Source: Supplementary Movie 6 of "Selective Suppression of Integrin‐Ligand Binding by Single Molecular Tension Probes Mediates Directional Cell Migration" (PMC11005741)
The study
The authors attach molecular tension probes to fibronectin-coated glass. Each probe carries an RGDfK peptide that binds integrin αvβ3 and breaks above a set force: 12 or 56 pN (double-stranded DNA probes) or 198 pN (PEG probe held by biotin-neutravidin). They test how this force limit affects cultured mouse embryonic fibroblasts (MEFs).

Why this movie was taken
It follows MEFs confined to fibronectin stripes 20 µm wide carrying the probes; the glass beyond the stripes is coated to repel cells. Red marks the fibronectin stripe; cells are unlabelled and appear in the grey image. Six panels: left column, control (DMSO); right column, PF573228, an inhibitor of focal adhesion kinase (FAK) phosphorylation at Tyr397 (10 µM in the methods). Rows from top: 12, 56 and 198 pN. Images every 10 min for 12 h; the printed clock runs from 0 to 720 min. Scale bars 100 µm.

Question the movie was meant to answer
How do cells behave and move on the stripes over time, and does this differ with probe strength or with the inhibitor?

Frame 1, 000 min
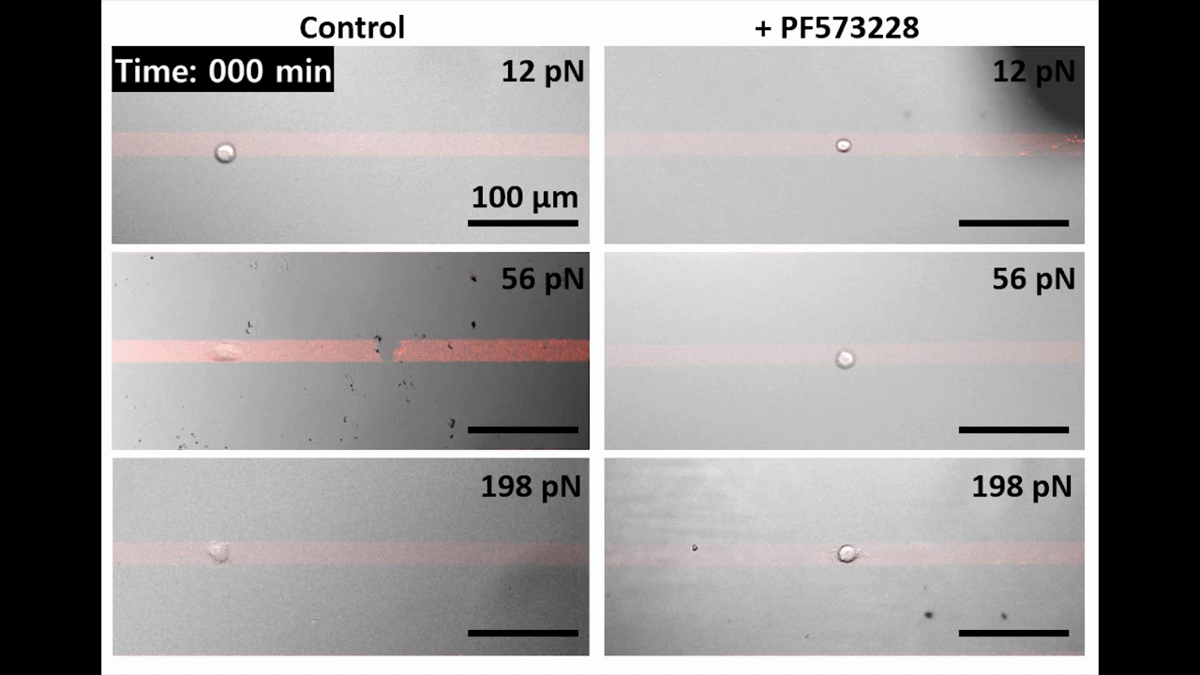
Each fibroblast here has to build its own traction on a one-dimensional track. Normally, integrins bind the matrix, talin and vinculin couple them to actomyosin, and the growing adhesions recruit FAK, which autophosphorylates at Tyr397 and docks Src to drive adhesion turnover and protrusion through Rac. αvβ3 can grip the RGDfK probes only until the load on a bond exceeds 12, 56 or 198 pN, so weak probes should rupture before adhesions mature, although the fibronectin itself offers other integrins a hold. PF573228 tests whether the cell needs FAK signalling to turn that grip into spreading and migration. The 20 µm stripe, with repellent glass on either side, leaves only two directions to travel.

The cells are at an early stage of attachment, one per stripe. Most are still round and refractile, about as wide as the stripe or narrower, so they have little adhesive contact and no front or rear. The 56 pN control is already flat and low in contrast along its stripe, the 198 pN control is partly flattened, and the inhibited 198 pN cell has slight extensions at its base. With one cell per condition, these differences could simply reflect when each cell landed. The 56 pN control stripe also has a break ahead that could block a migrating cell.

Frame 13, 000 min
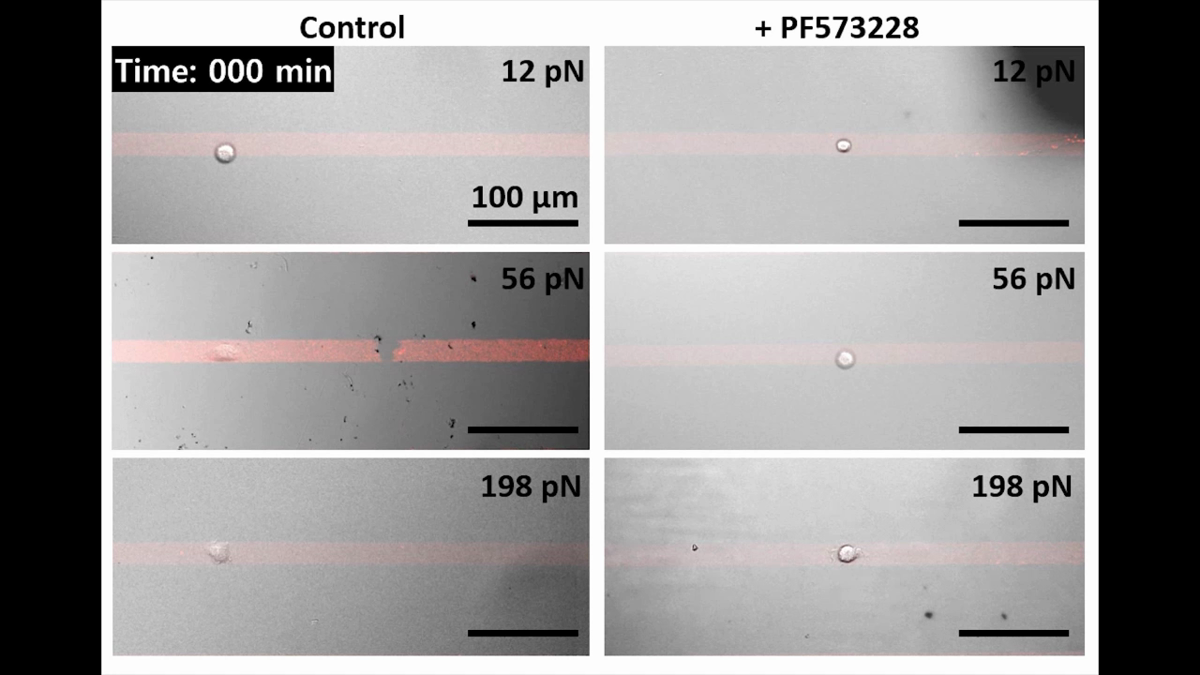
The fibroblasts have not visibly changed, and the clock still reads 0 min, so this is the same starting moment held on screen. The unchanged outlines therefore can't be taken as stalled spreading, stable adhesion or an effect of PF573228. The comparison still starts with the 56 pN control flattened, the 198 pN control partly flattened, and the other four cells largely rounded.

One detail matters for what follows: the round 12 pN control cell sits against one edge of its stripe, so part of its body probably overhangs repellent glass. Its integrins can engage only on the coated side, and it may need to pull itself onto the track before it can spread along it. A slow start there would not by itself show that the 12 pN probes are failing.

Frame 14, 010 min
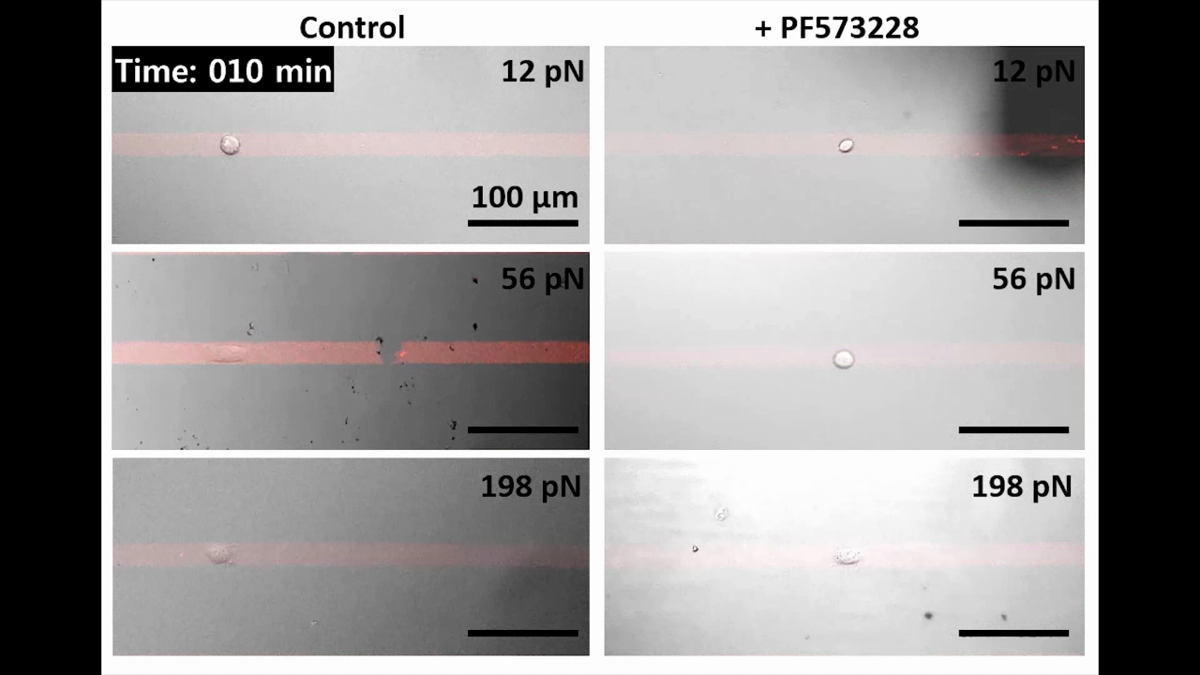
The inhibited 198 pN fibroblast has begun to spread: within 10 min its refractile, rounded body has become a flatter, granular cell, elongated along the stripe. Early attachment and flattening therefore do not strictly need full FAK Tyr397 signalling here. Integrin binding and actin polymerisation probably suffice, and bonds that hold to 198 pN may help. The brighter background lowers contrast, but the cell's changed outline and texture suggest real flattening.

The 12 pN control has moved several micrometres onto its stripe and is less refractile, though still round. It probably gained enough grip to draw itself over the coated side, although passive rolling of a loosely attached cell could look similar. The 56 pN control lengthens slightly along the track, and the 198 pN control remains partly flattened. In contrast, the inhibited 12 and 56 pN cells stay compact and refractile, becoming only slightly oval, with no clear protrusions. No cell shows sustained migration yet.

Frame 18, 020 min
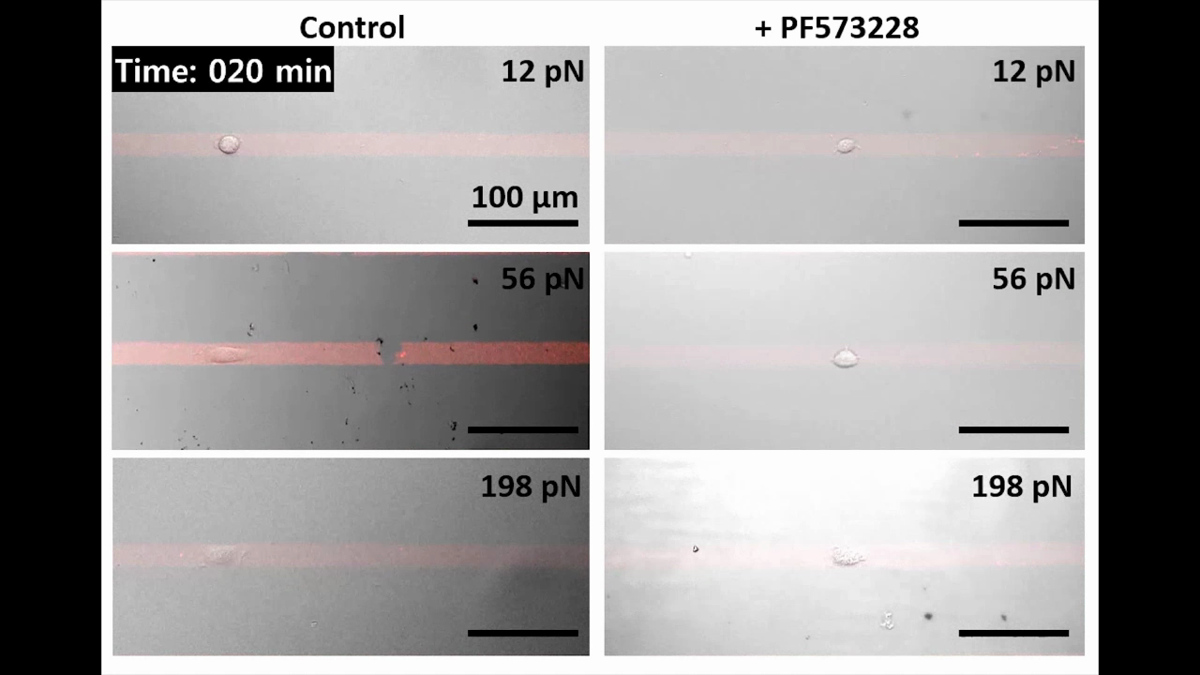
The two inhibited fibroblasts that had lagged, on 12 and 56 pN probes, have now begun to spread, so blocking FAK Tyr397 phosphorylation has at most delayed this step. The 12 pN cell loses its bright, refractile rim and puts out fine projections at its ends; the passing shadow has cleared and altered contrast, but the new projections support real attachment. The 56 pN cell broadens at its base into short points along the stripe, with a small projection on one side. Actin polymerisation and nascent adhesions, which carry little load, probably suffice here, with fibronectin-binding integrins such as α5β1 possibly helping.

The inhibited 198 pN cell pushes an irregular edge further along its track. Among controls, the 198 pN cell flattens further, the 56 pN cell stays elongated, and the 12 pN cell remains mostly round with tiny projections. No cell body has clearly migrated, so neither probe strength nor FAK inhibition yet separates the cells by motility.

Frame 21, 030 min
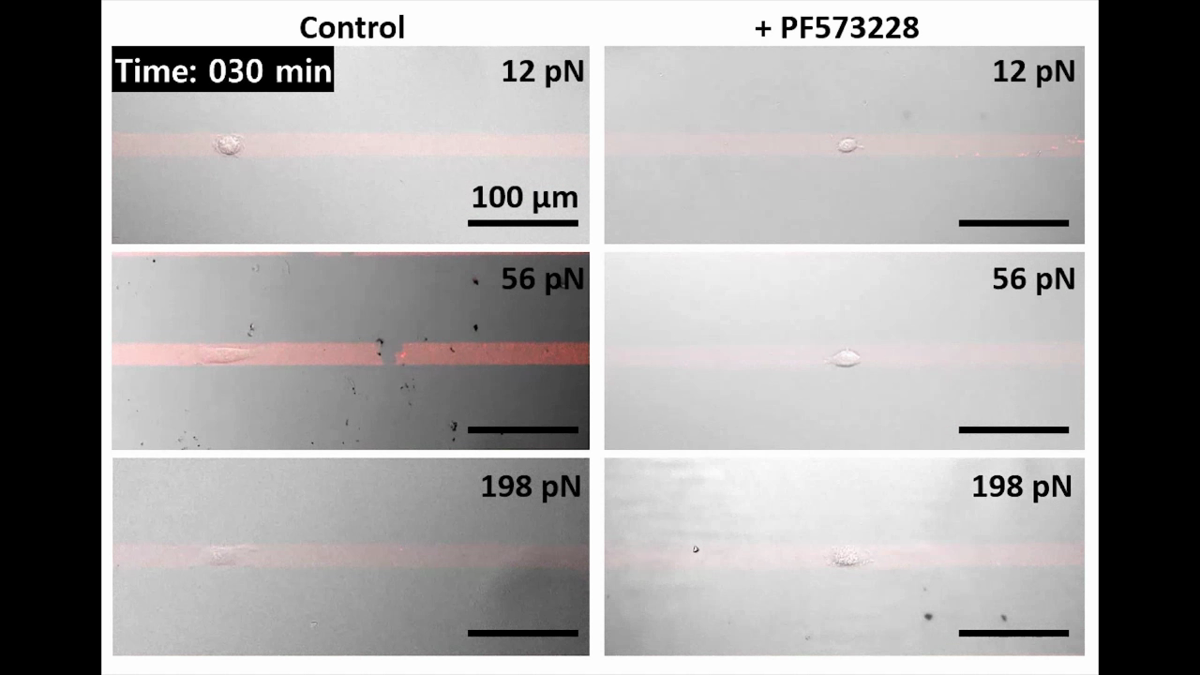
The 12 pN control fibroblast has now begun to spread: its smooth round body becomes a broader, granular cell with an irregular rim, still about as long as it is wide. A 12 pN limit on the αvβ3 probes therefore does not stop it from starting to spread, and its late start fits its initial position on the stripe edge. Actin probably pushes out all round the cell before any axis is set, with integrins on the fibronectin sharing the load.

The 198 pN control is the fastest to find an axis. It sends narrow processes along the stripe edges from both ends and grows from about 45 to 60 µm in this step, while its flat body stays put, so protrusion is already being guided by the coated track.

The inhibited 56 pN cell also becomes asymmetric, with a tapered extension along the stripe from one end, although a short side spike persists. The track probably favours lengthwise protrusion even with FAK Tyr397 phosphorylation blocked. The inhibited 198 pN cell spreads into a thinner, granular fringe, and the inhibited 12 pN cell stays small, with a short projection at one end. The 56 pN control lengthens slightly. No cell is clearly migrating yet.

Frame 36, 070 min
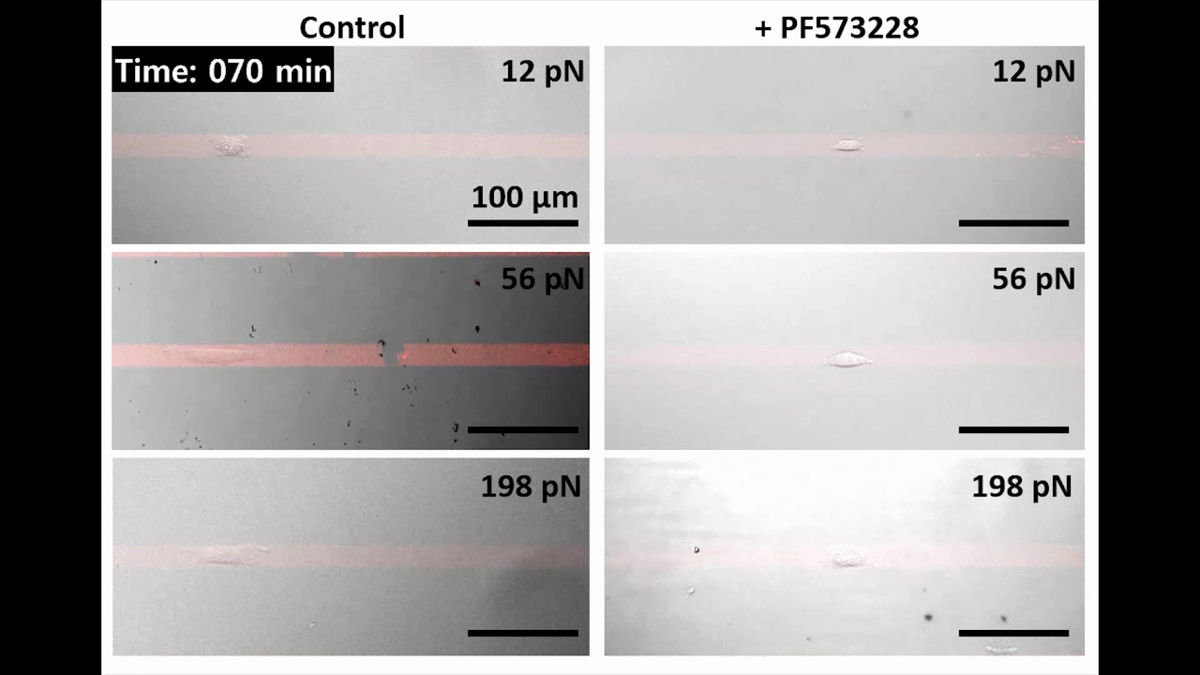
The fibroblasts are turning early spreading into alignment with the track, and the controls on stronger probes go furthest. The 56 pN control extends a thin process away from the stripe break, reaching roughly 100 µm in length, while the 198 pN control thins into a spindle of about 70 µm. Their grip probably lets actin protrusion persist at the ends while actomyosin tension aligns the body, though both began flatter.

The 12 pN control keeps flattening but stays short and granular, filling the stripe's width without a clear long axis. Its adhesions may rupture before they carry enough load to polarise it, or it may still be catching up.

With FAK inhibited, the 12 pN cell flattens slightly with short points at both ends, and the 56 pN cell's one-sided taper becomes a bipolar spindle of about 40 µm, still refractile. The 198 pN cell hardly lengthens despite its early start, so FAK signalling may matter more for elongation than for attachment. No cell body has clearly migrated.

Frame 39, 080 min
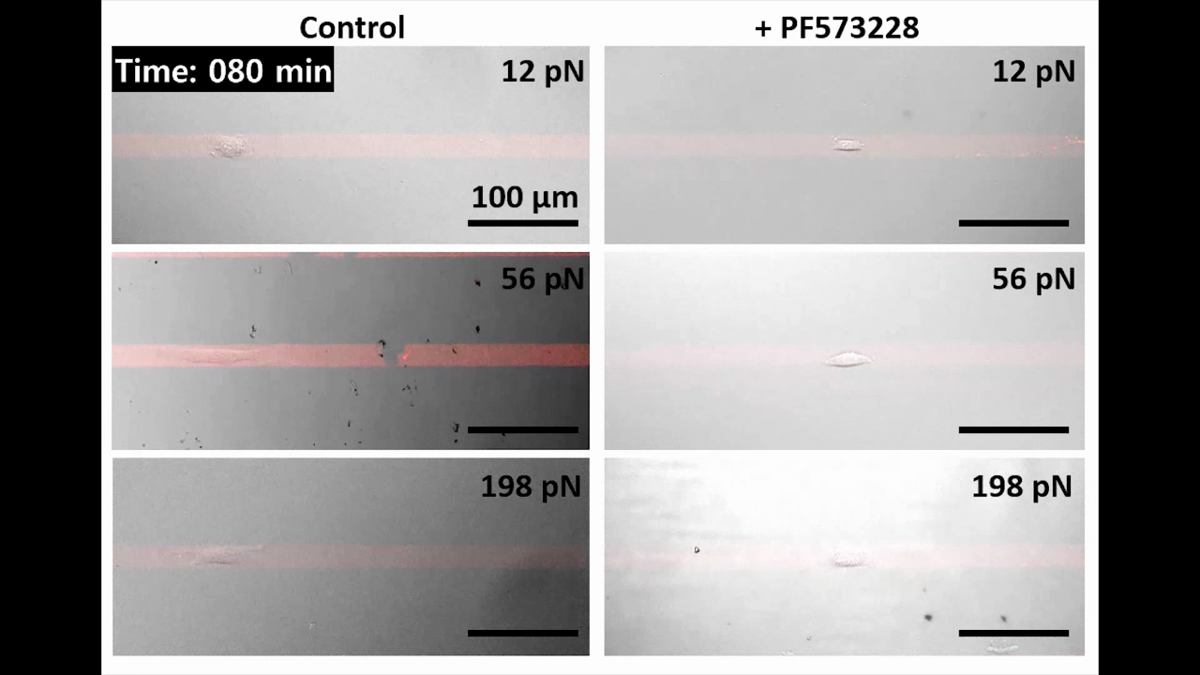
The control fibroblasts are still remodelling their ends, while the inhibited cells barely change. On 56 pN probes, the narrow process pointing away from the stripe break does not withdraw; it broadens into a flat, low-contrast fan whose edge lies several micrometres further out, and the other end also spreads faintly, so the whole cell is now roughly 105 µm long around a body that stays put. Actin is probably converting a pilot process into a lamella on both sides, which is spreading rather than a choice of front.

The 198 pN control exchanges one protrusion for another: the tip at one end pulls back a few micrometres while a thin new process appears beyond the opposite end. Its two ends are still competing. The 12 pN control now tapers slightly into an oval along the stripe, which favours delayed alignment over an inability to polarise.

With FAK inhibited, the 56 pN cell remains a refractile spindle, and the 12 and 198 pN cells stay short and in place. That fits slower protrusion and adhesion turnover, but ten minutes is too short to show it.

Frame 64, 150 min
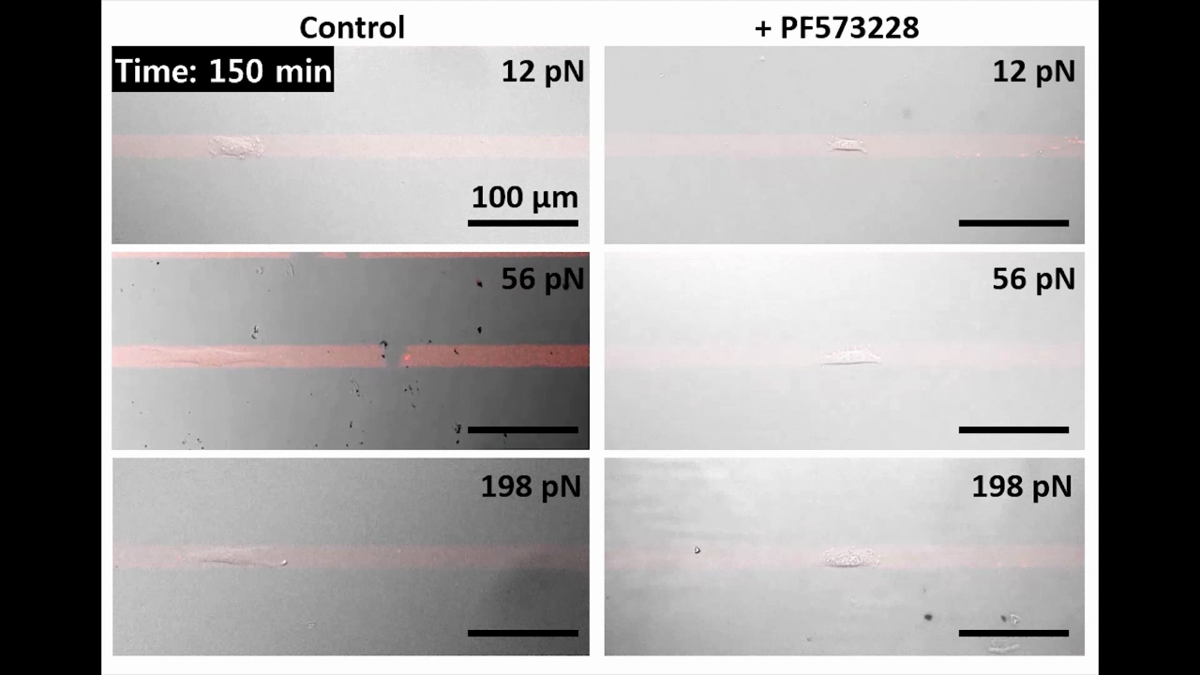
The inhibited fibroblasts on stronger probes are now elongating, so blocking FAK Tyr397 phosphorylation appears to slow this step rather than prevent it. The 56 pN cell gradually loses its refractile spindle form, flattens to about 55 µm, and extends fine tips before one end broadens. The 198 pN cell grows from about 30 to 50 µm as a granular oval. This weakens my earlier suggestion that FAK signalling is especially needed for elongation. The inhibited 12 pN cell flattens but stays near 35 µm, perhaps because weak grip and reduced signalling together limit protrusion.

The 12 pN control also lengthens, to about 50 µm, so it was indeed catching up. On 56 pN probes, the control keeps extending at both ends and now spans about 130 µm around a body that has hardly moved, so it is stretching without a committed front. The 198 pN control remains a thin spindle; it pulls in the end of one side while the other carries a knobbed process, and its body lies some 10-15 µm along the track, a possible start to migration. The inhibited cells remain essentially in place.

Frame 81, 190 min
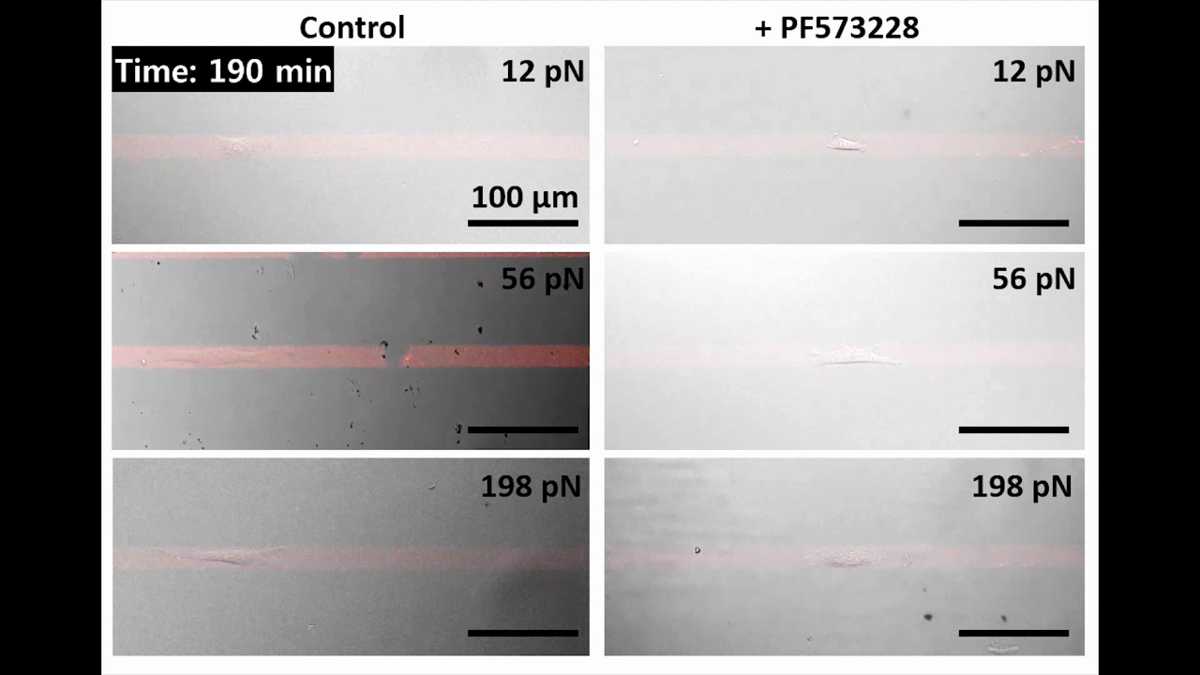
The inhibited fibroblasts on the two stronger probes are still gaining length at both ends without moving off. On 56 pN probes, the cell grows from about 55 to 80 µm, thinning its tips in small steps while its body stays almost in place. The 198 pN cell spreads a faint granular fringe along the stripe to roughly 70 µm or more. Actin protrusion therefore continues with FAK Tyr397 phosphorylation blocked, but two opposed ends of similar strength would produce stretching rather than travel. The inhibited 12 pN cell stays near 35 µm, consistent with adhesions too weak to hold extended tips.

Among controls, the 198 pN cell sends a long, thin process from one end, reaching about 120 µm. Its body does not advance further, so the earlier shift does not yet look like sustained migration. The 56 pN control remains long and flat. The 12 pN control loses contrast, probably by flattening, which leaves its true length uncertain.

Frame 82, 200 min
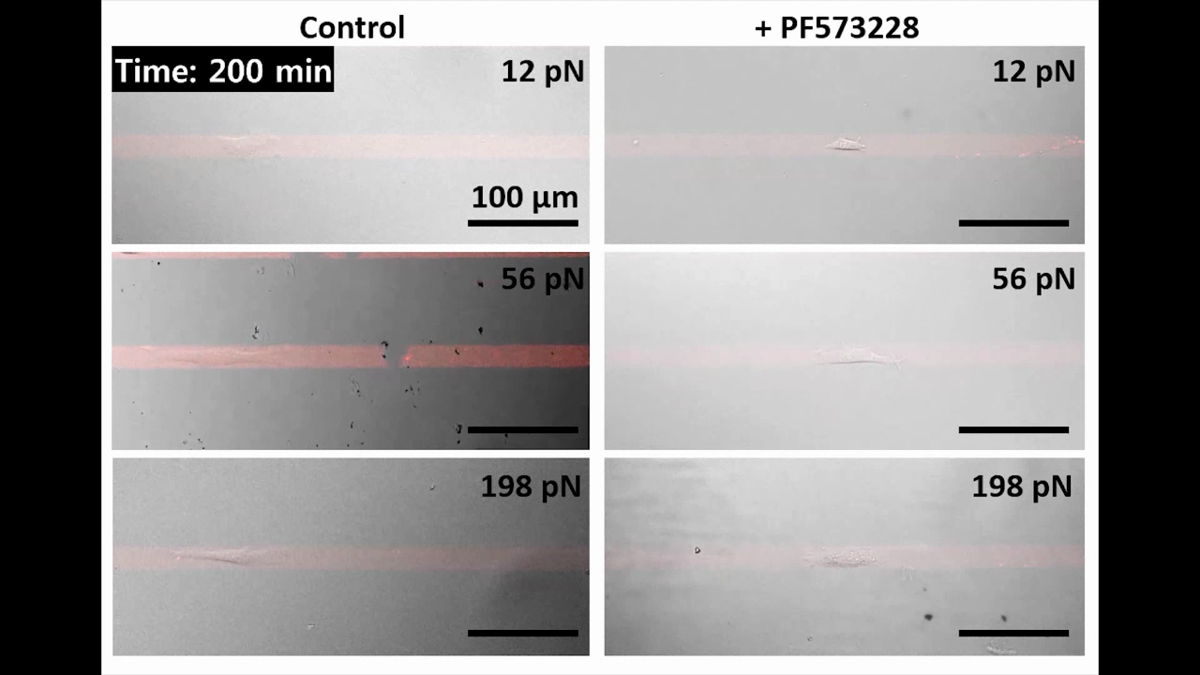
The inhibited fibroblasts are reshaping their edges without gaining length or travelling, so their cytoskeleton is active but not organised into a lasting front. On 12 pN probes, the cell reverses its asymmetry: the blunt end with its small projection becomes a taper, while a short projection appears near the opposite end, and length stays near 35 µm. Its protrusions probably form on contacts that fail or turn over before one end can dominate, although a single reversal cannot separate weak grip from lost FAK signalling. On 56 pN probes, the spiky side edge smooths and one tip splits into fine points, probably by retraction and local actin growth, with the body in place. The 198 pN cell's faint fringe is less distinct, so further spreading is not supported.

The 198 pN control's long process appears about 20 µm shorter, suggesting that it was exploratory, though low contrast could hide its tip. The 12 and 56 pN controls show no clear migration.

